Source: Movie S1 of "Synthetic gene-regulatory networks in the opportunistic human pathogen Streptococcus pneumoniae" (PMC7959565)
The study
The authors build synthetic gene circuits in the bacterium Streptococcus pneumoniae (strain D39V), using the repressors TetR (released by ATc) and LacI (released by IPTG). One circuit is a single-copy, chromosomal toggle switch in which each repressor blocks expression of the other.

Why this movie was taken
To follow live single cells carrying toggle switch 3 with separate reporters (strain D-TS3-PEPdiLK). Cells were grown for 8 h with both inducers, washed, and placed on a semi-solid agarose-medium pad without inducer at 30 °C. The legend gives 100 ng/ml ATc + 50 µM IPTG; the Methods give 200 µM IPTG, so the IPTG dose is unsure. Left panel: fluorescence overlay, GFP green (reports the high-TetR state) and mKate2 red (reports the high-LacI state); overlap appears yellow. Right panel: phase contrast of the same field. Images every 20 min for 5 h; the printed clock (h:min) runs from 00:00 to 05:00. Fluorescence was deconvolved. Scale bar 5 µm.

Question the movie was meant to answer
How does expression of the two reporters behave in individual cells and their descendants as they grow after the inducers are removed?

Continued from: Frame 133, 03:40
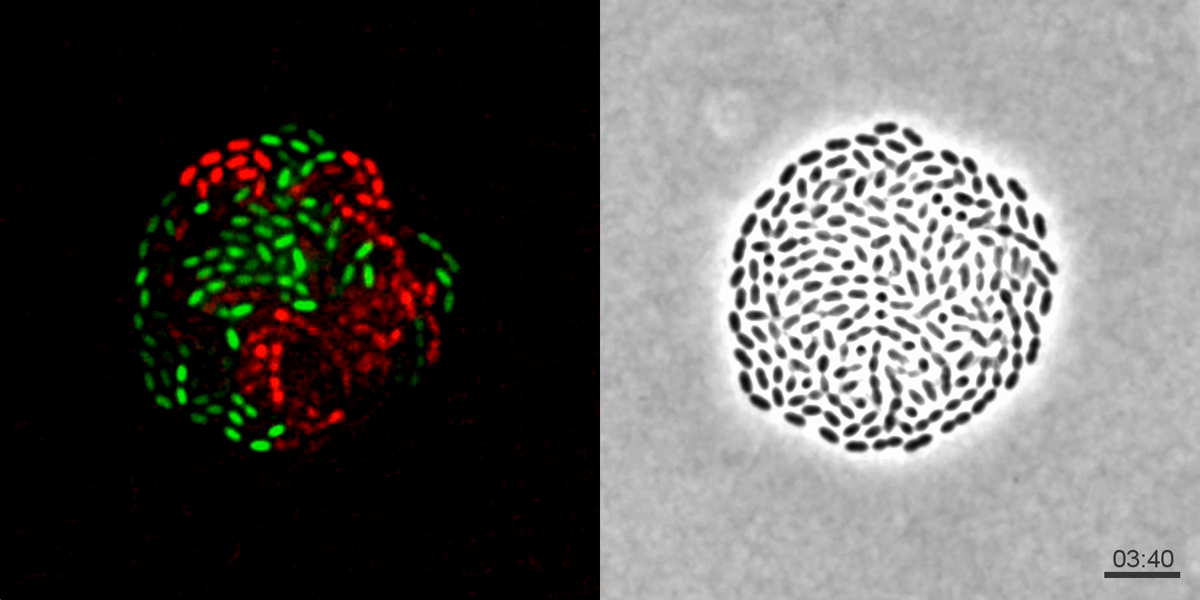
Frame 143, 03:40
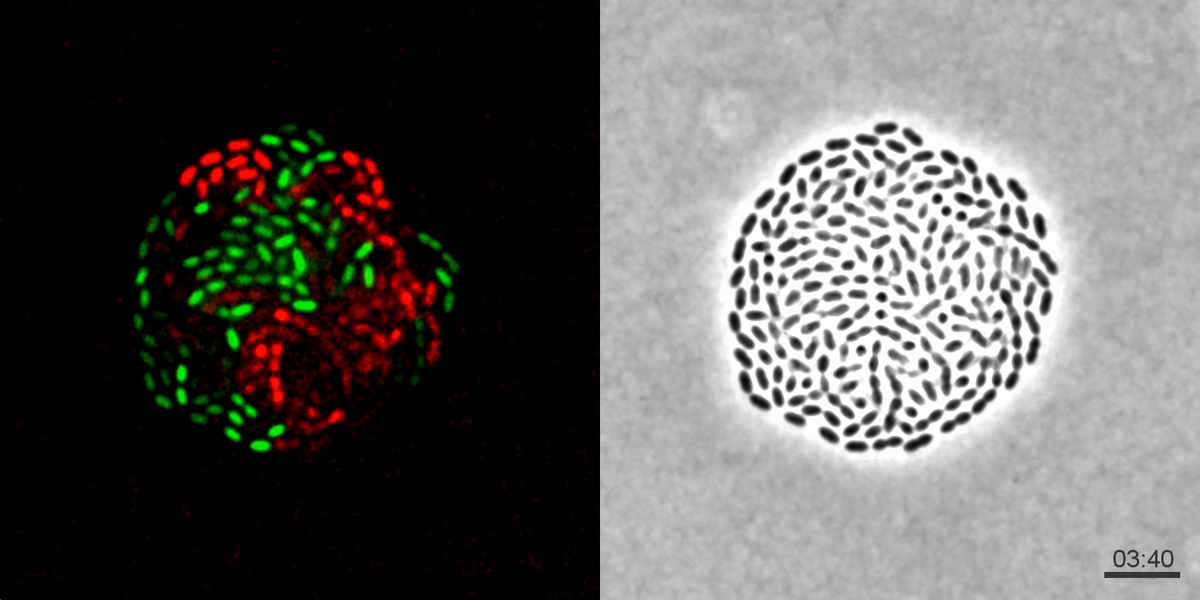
The colony does not visibly change: the clock still reads 03:40, and every pneumococcus keeps its position, constriction and reporter state. This is the same time point held on display, so it adds no evidence of further commitment.

The still pattern does bear on the cells along the edge beside the hazy mKate2 sector, which show dense, intact bodies in phase contrast but almost no GFP or mKate2. Most are neighbours, in a run of roughly ten that was equally dark at 03:20, and some are constricted, so they look like a growing family that passes on its darkness. After more than five doublings, inherited repressor would be near one-fortieth of its starting level, so the original double repression probably no longer holds them.

They may express one arm too weakly for the display to show, carry a damaged circuit, or still be undecided. In a LacI-TetR toggle in E. coli, the balance point between the two states lies at low levels of both proteins, though cells there eventually move to one side (PMC5693866). Cells starting close to balance could therefore stay dim for some time while making a little of each repressor.

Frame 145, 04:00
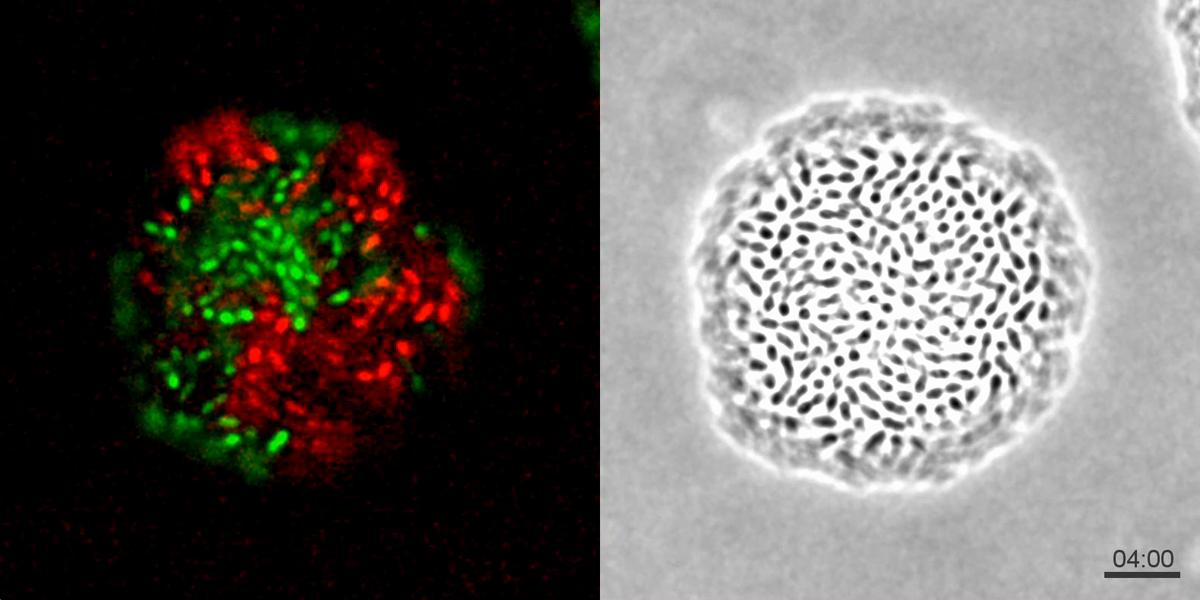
The growing colony keeps its inherited toggle states in place while its cells come to lie at more than one height. Its footprint expands by about half in 20 minutes, although blur at the rim inflates this. Interior cells appear sharp but those in a broad rim all round are blurred, so a focus shift has exposed a height difference between centre and edge. Crowding could produce it: in E. coli under agarose, pushing cells force a second layer upward near the colony centre (PMC4208374). How far this colony has risen cannot be read from one plane. Many interior cells look short and round, and they lose about a quarter of their apparent length since 03:40, too much for the number of divisions seen, so most of that is probably focus, with some cells tilted.

The mKate2-rich edge clusters, the GFP-rich interior family and the GFP-rich edge patches all remain in their former sectors and grow outward, with no sector visibly reversing. This supports self-sustaining repression passed to daughters. Scattered cells with both signals lie mainly where opposite families meet, so stacked cells or blur are likelier than renewed co-expression. Individual brightness is no longer comparable with 03:40. A neighbouring colony with GFP-positive cells has also reached the field.

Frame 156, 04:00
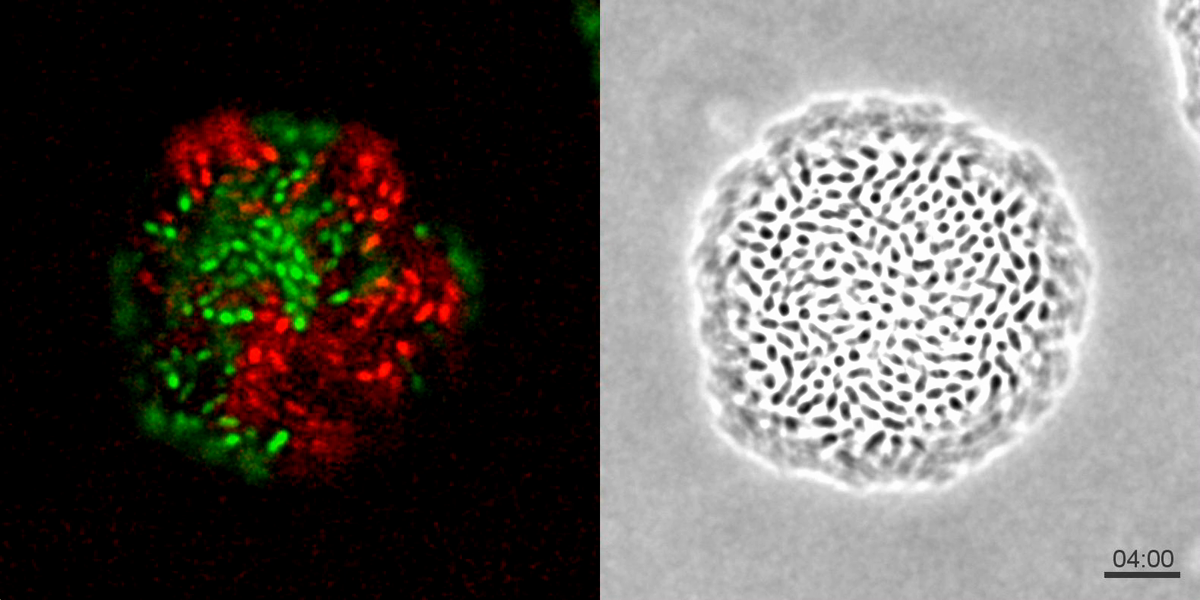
The colony does not visibly change: the clock still reads 04:00, and every pneumococcus keeps its position and reporter state. This is the same time point held on display, so it adds no evidence of further growth, mounding or switching.

The still pattern does suggest when the choice was made. High-TetR and high-LacI families alternate around the rim and through the interior, forming roughly eight or more patches, whereas the colony began with about six cells that all carried both reporters. Many lineages therefore probably committed separately, some after the founders' first divisions, so close relatives could take opposite states. That fits chance differences in inherited repressor tipping a fairly balanced switch, with daughters then keeping the result. Growth can also push one family apart into several patches, so patch number is only a rough guide to the number of independent choices.

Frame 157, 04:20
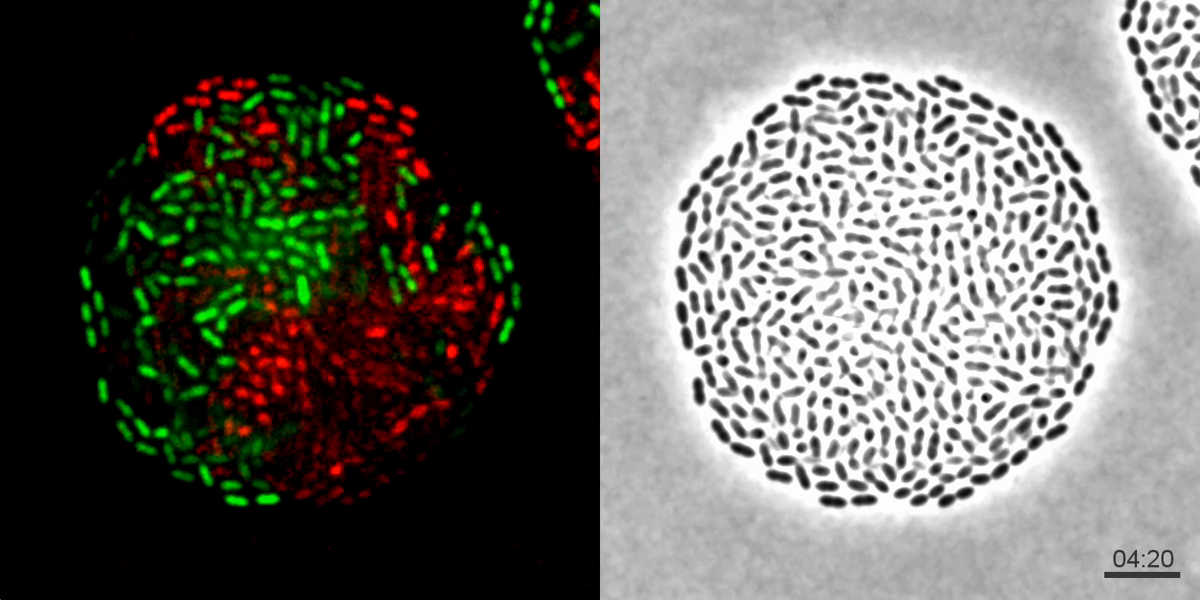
The pneumococci keep passing on their toggle states, and most bright cells that can now be resolved carry one dominant reporter: more than four in five of about 425 scored. The rim has come into focus, so the mixed-looking zones of 04:00 mostly separate into neighbouring GFP-rich and mKate2-rich cells, as expected for blur or overlap. The interior GFP family and the mKate2-rich edge clusters keep their sectors, with no patch visibly reversing.

The neighbouring colony now shows both GFP-rich and mKate2-rich cells, so a separate family has also split between the two states.

The footprint expands by only about a quarter, but blur exaggerated the 04:00 outline; over the 40 minutes since 03:40 it grows 1.8-fold, so the earlier pace is holding. The interior is now paler and less sharp than the rim, supporting different heights. Rim cells mostly lie along the edge, probably aligned by crowding.

Sharply focused cells along one stretch of rim remain almost dark in both reporters, so blur cannot explain them. They are a contiguous group of about 18, some constricted, where about ten were dark at 03:20. A dark lineage is therefore growing and dividing without turning on either reporter visibly.

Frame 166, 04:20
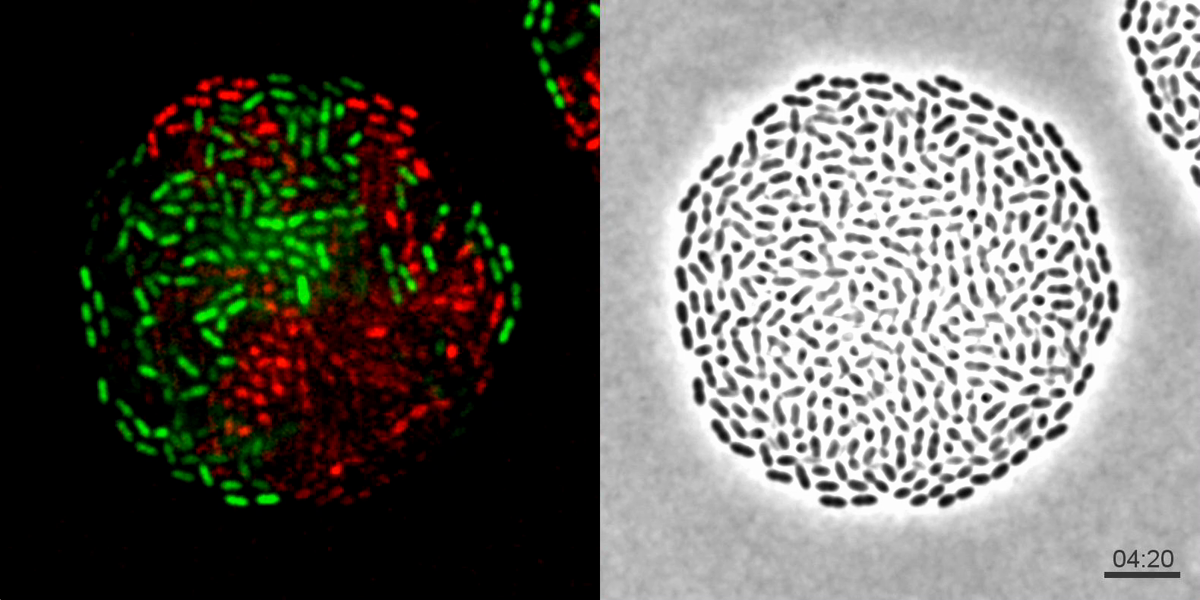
The colony does not visibly change: the clock still reads 04:20, and every pneumococcus keeps its position, constriction and reporter state. This is the same time point held on display, so it adds no evidence of growth, switching or stability.

The still pattern does bear on whether either state burdens its cells. Strongly one-sided cells number about 190 for mKate2 and 160 for GFP, nearly the ratio at 03:20, an hour and a half of generations ago, and constricted pairs occur in both. Neither high TetR nor high LacI therefore appears to slow growth severely, so unequal growth is unlikely to explain the mixture. The comparison is rough, because late commitment also adds cells and some are too dim to assign.

Short GFP-rich pairs also lie among mKate2-rich cells near one edge. TetR and LacI act inside the cell that makes them, so such neighbours can hold opposite states. These pairs can be followed back through 03:40 and 03:20 to the one bright GFP cell lying slightly apart from the interior family at 02:40. Growth probably pushed that branch away and mKate2-rich cells came to surround it, so a separate later choice is not needed.

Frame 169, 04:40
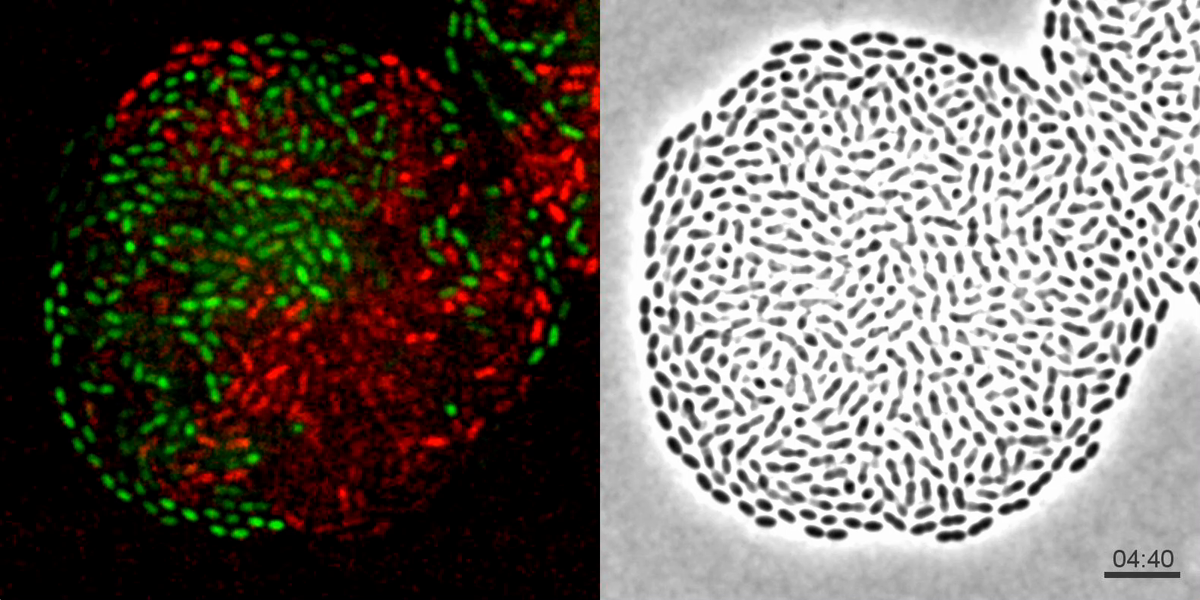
The pneumococci are still growing at close to full pace, and daughters keep their parents' toggle state. The colony's footprint expands by roughly a third in 20 minutes, near what a 40-minute doubling predicts, although contact with its neighbour now limits the measurement. Rim and interior cells are both resolved, so any height difference between them is small at this focus.

Many constricted rim pairs have split into shorter cells. The few GFP-rich pairs embedded among mKate2-rich cells become an arc of about eight short cells, still GFP-rich. They probably all descend from the one bright GFP cell that lay apart at 02:40: one to about eight cells in two hours is three divisions with no visible reversal. A lineage surrounded by the opposite state thus holds its own, as expected if TetR keeps acting inside each daughter.

The colony has also met its neighbour, and GFP-rich and mKate2-rich cells lie side by side near the contact without visible conversion. Returning mKate2 background suggests rescaling, so the stronger mKate2 haze is not evidence of switching. Scattered mixed-looking cells again lie mostly where families meet, so overlap is likelier than renewed co-expression.

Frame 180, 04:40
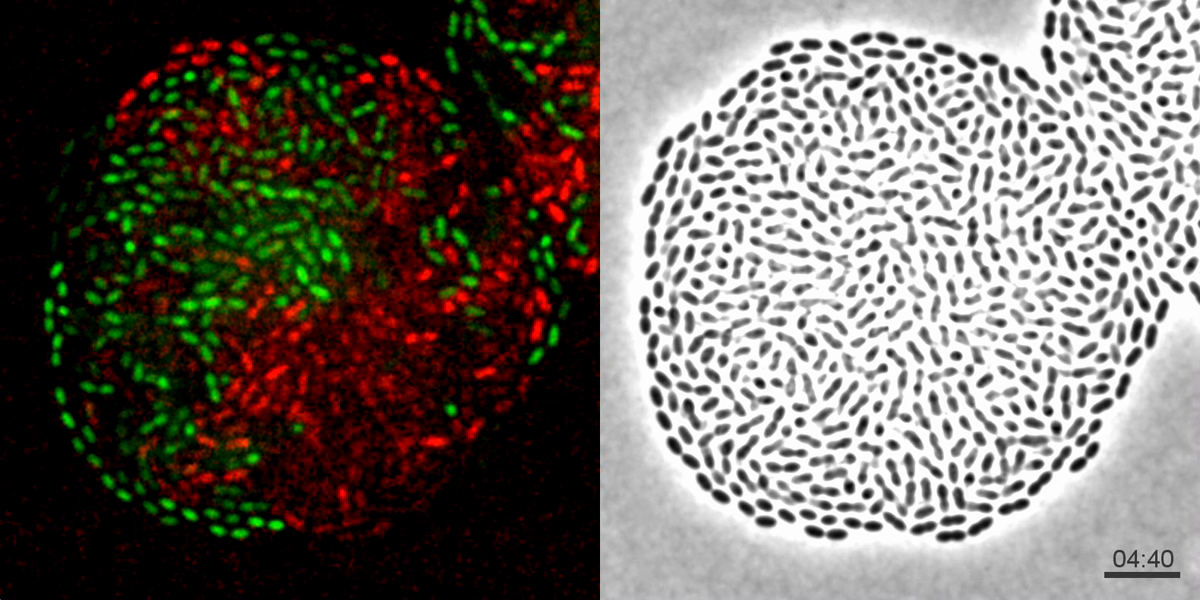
The colony does not visibly change: the clock still reads 04:40, and every pneumococcus keeps its position, constriction and reporter state. This is the same time point held on display, so it adds no evidence of growth or stability.

The still pattern does raise one question about timing. Two GFP-bright cells sit alone in the mKate2-rich sector, one near the edge and one deeper inside, without equally bright relatives. At a 40-minute doubling, a lineage that committed two hours ago should now have about eight descendants.

The near-edge cell is not wholly without GFP company: weakly GFP-positive cells occupy this stretch of rim now, and did so at 03:40 and 04:20. It may be a member of that dim family that has recently raised TetR expression. Its round outline suggests that it stands on end, which would also make it look brighter. The deeper signal does not coincide with a sharp cell body in phase contrast, so that cell probably lies above or below the main layer and may have slid away from a GFP-rich family. A rare flip from high LacI remains possible for either, but its history would have to be traced to show it.

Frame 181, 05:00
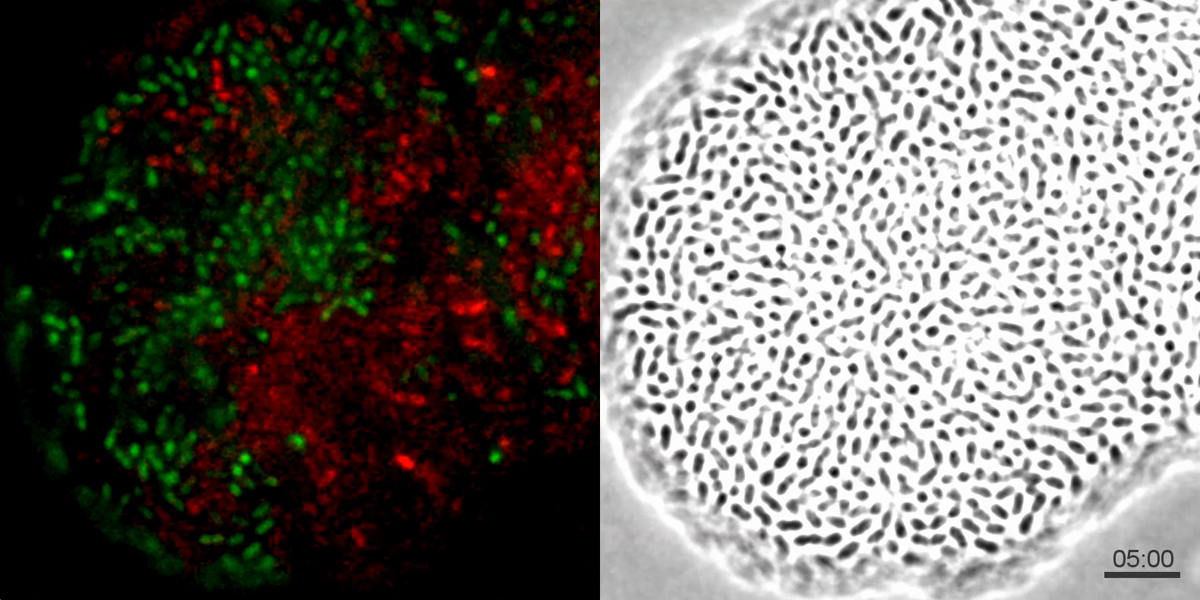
The toggle has kept two heritable states to the end of the movie: the colony, founded by cells carrying both reporters, is now a mosaic of high-TetR and high-LacI families. It has spread beyond the field and merges further with its neighbour, closing the gap between them, so its growth can no longer be measured. The interior GFP-rich family and adjoining mKate2-rich sector remain in place, with no visible wholesale conversion, as expected if each repressor is renewed in daughters.

The two isolated GFP-bright cells persist as growth carries the edge one outward, so their signal was not a one-frame fluctuation; their origin remains unknown. The GFP-rich arc is too blurred to follow cell by cell.

The rim is blurred while interior cells look short and often round. The same appearance came at 04:00 and went at 04:20 and 04:40, so it mainly reflects where the focus lies, although rim and centre must differ in height for only one to be sharp. Weaker reporter outlines and mixed-looking cells are therefore poor evidence of lost or reversed commitment.

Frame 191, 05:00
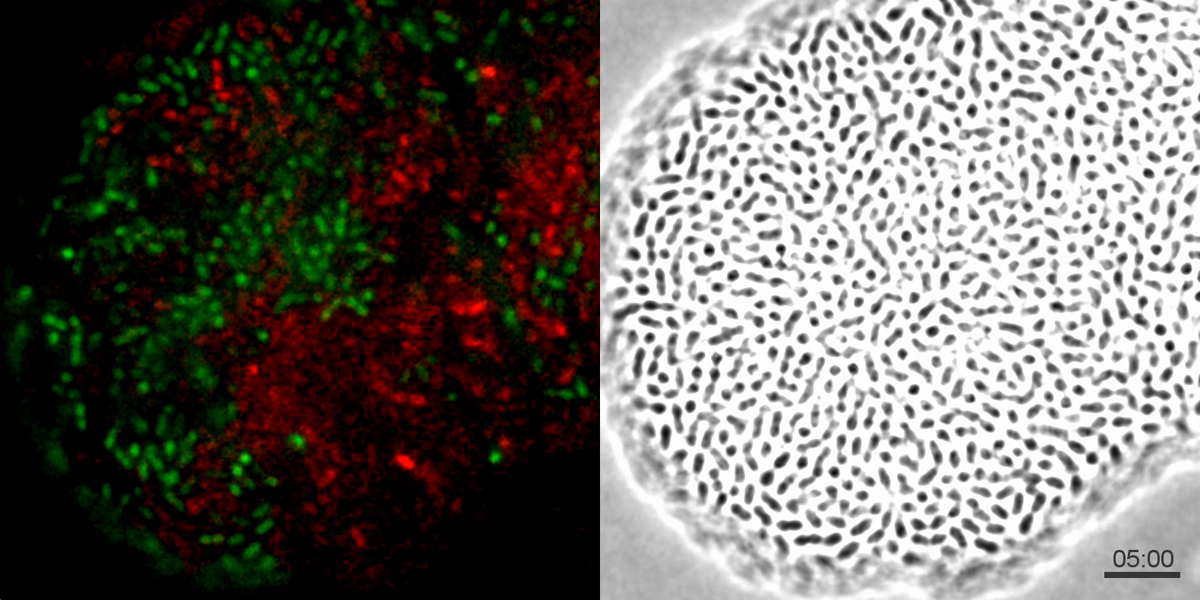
The colony does not visibly change: the clock still reads 05:00, and every pneumococcus keeps its position and reporter state. This is the same time point held on display, so it adds no evidence of growth, switching or stability.

The final pattern does help judge how long the toggle's memory lasts. One-sided families were distinct by about 02:40, and 140 minutes at a 40-minute doubling is roughly three and a half generations. A stable reporter left over from a brief early burst would by now be near one-eleventh of its level. Families that remain clearly GFP-rich or mKate2-rich are therefore probably still making the winning repressor and its reporter, although display scaling prevents a strict test.

The movie supports two states inherited over a few generations. It cannot show how rarely cells flip over longer times, nor which state the dim cells hold.

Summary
In this toggle, TetR and LacI each block the other's expression, so a cell should settle into high TetR (GFP) or high LacI (mKate2). ATc and IPTG had disabled both repressors, and at 00:00 all of the roughly six founders carried both reporters. After washout, the regained repressors probably held both promoters down at first. Both signals faded by 01:20, faster than growth alone can explain, so bleaching or image processing contributes. The cells doubled about every 40 minutes, reaching about 45 by 02:00, when faint patchiness appeared.

By 02:40, GFP and mKate2 increasingly marked different cells. Colony GFP then rose about five-fold by 03:20 while cell number did not quite double, so winning arms were very probably making new reporter. These families kept their sectors through 04:40, and a neighbouring colony also contained both states. At 05:00 the merged colony remained a mosaic, but blur from focus and unequal height prevented reliable cell-by-cell reading.

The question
The movie answers partly, and clearly at the level of families. Cells begin with both reporters, and until 01:20 cells richer in one are richer in the other. That link weakens by 02:00, is gone at 02:40 and reverses by 03:40, when about nine in ten cells bright enough to score carry almost only one reporter. Descendants generally keep their family's state. The mKate2-rich edge pair of 02:40 becomes about eight cells by 03:20, and one GFP cell lying apart at 02:40 probably gives an arc of about eight by 04:40, roughly three divisions without visible reversal inside the opposite sector.

Commitment is neither simultaneous nor complete; some cells stay dim or mixed at 03:40, and one rim family is still dark at 04:20. Imaging every 20 minutes, a shifting mKate2 background and late blur prevent exact commitment times, switching rates or full lineages from being read. Processing may also exaggerate how one-sided dim cells look. This is essentially one colony.

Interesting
Relatives apparently chose separately, and late. Clear divergence took about four doublings, and more patches formed than there were founders. Chance differences in inherited repressor may tip a balanced switch. I am moderately sure, because growth also splits families. GFP-rich cells stand out before mKate2-rich ones, but slow mKate2 maturation, known in yeast (PMC8938947), could cause that order. Lineage tracking across many colonies, with varied ATc and IPTG doses and reporters swapped, would test both points.

A contiguous group of sharply focused rim cells stays almost dark in both reporters, about ten at 03:20 and 18 at 04:20, so darkness seems to run in a dividing lineage. They could linger near the switch's balance point, which lies at low levels of both repressors in an E. coli toggle (PMC5693866), express one arm weakly, or carry a damaged circuit. The darkness is fairly sure, its cause unknown. Following such cells longer, re-inducing each arm and sequencing the toggle would separate these.

Two isolated GFP-bright cells lie in the mKate2-rich sector at 04:40 and persist at 05:00. The edge one lies near weakly GFP-positive cells and looks as if it stands on end; the deeper one lies out of the main layer. Late commitment or displacement is likelier than a flip from high LacI. Faster imaging of sparse or microfluidically confined lineages, with fixed display scaling, would reveal their history.

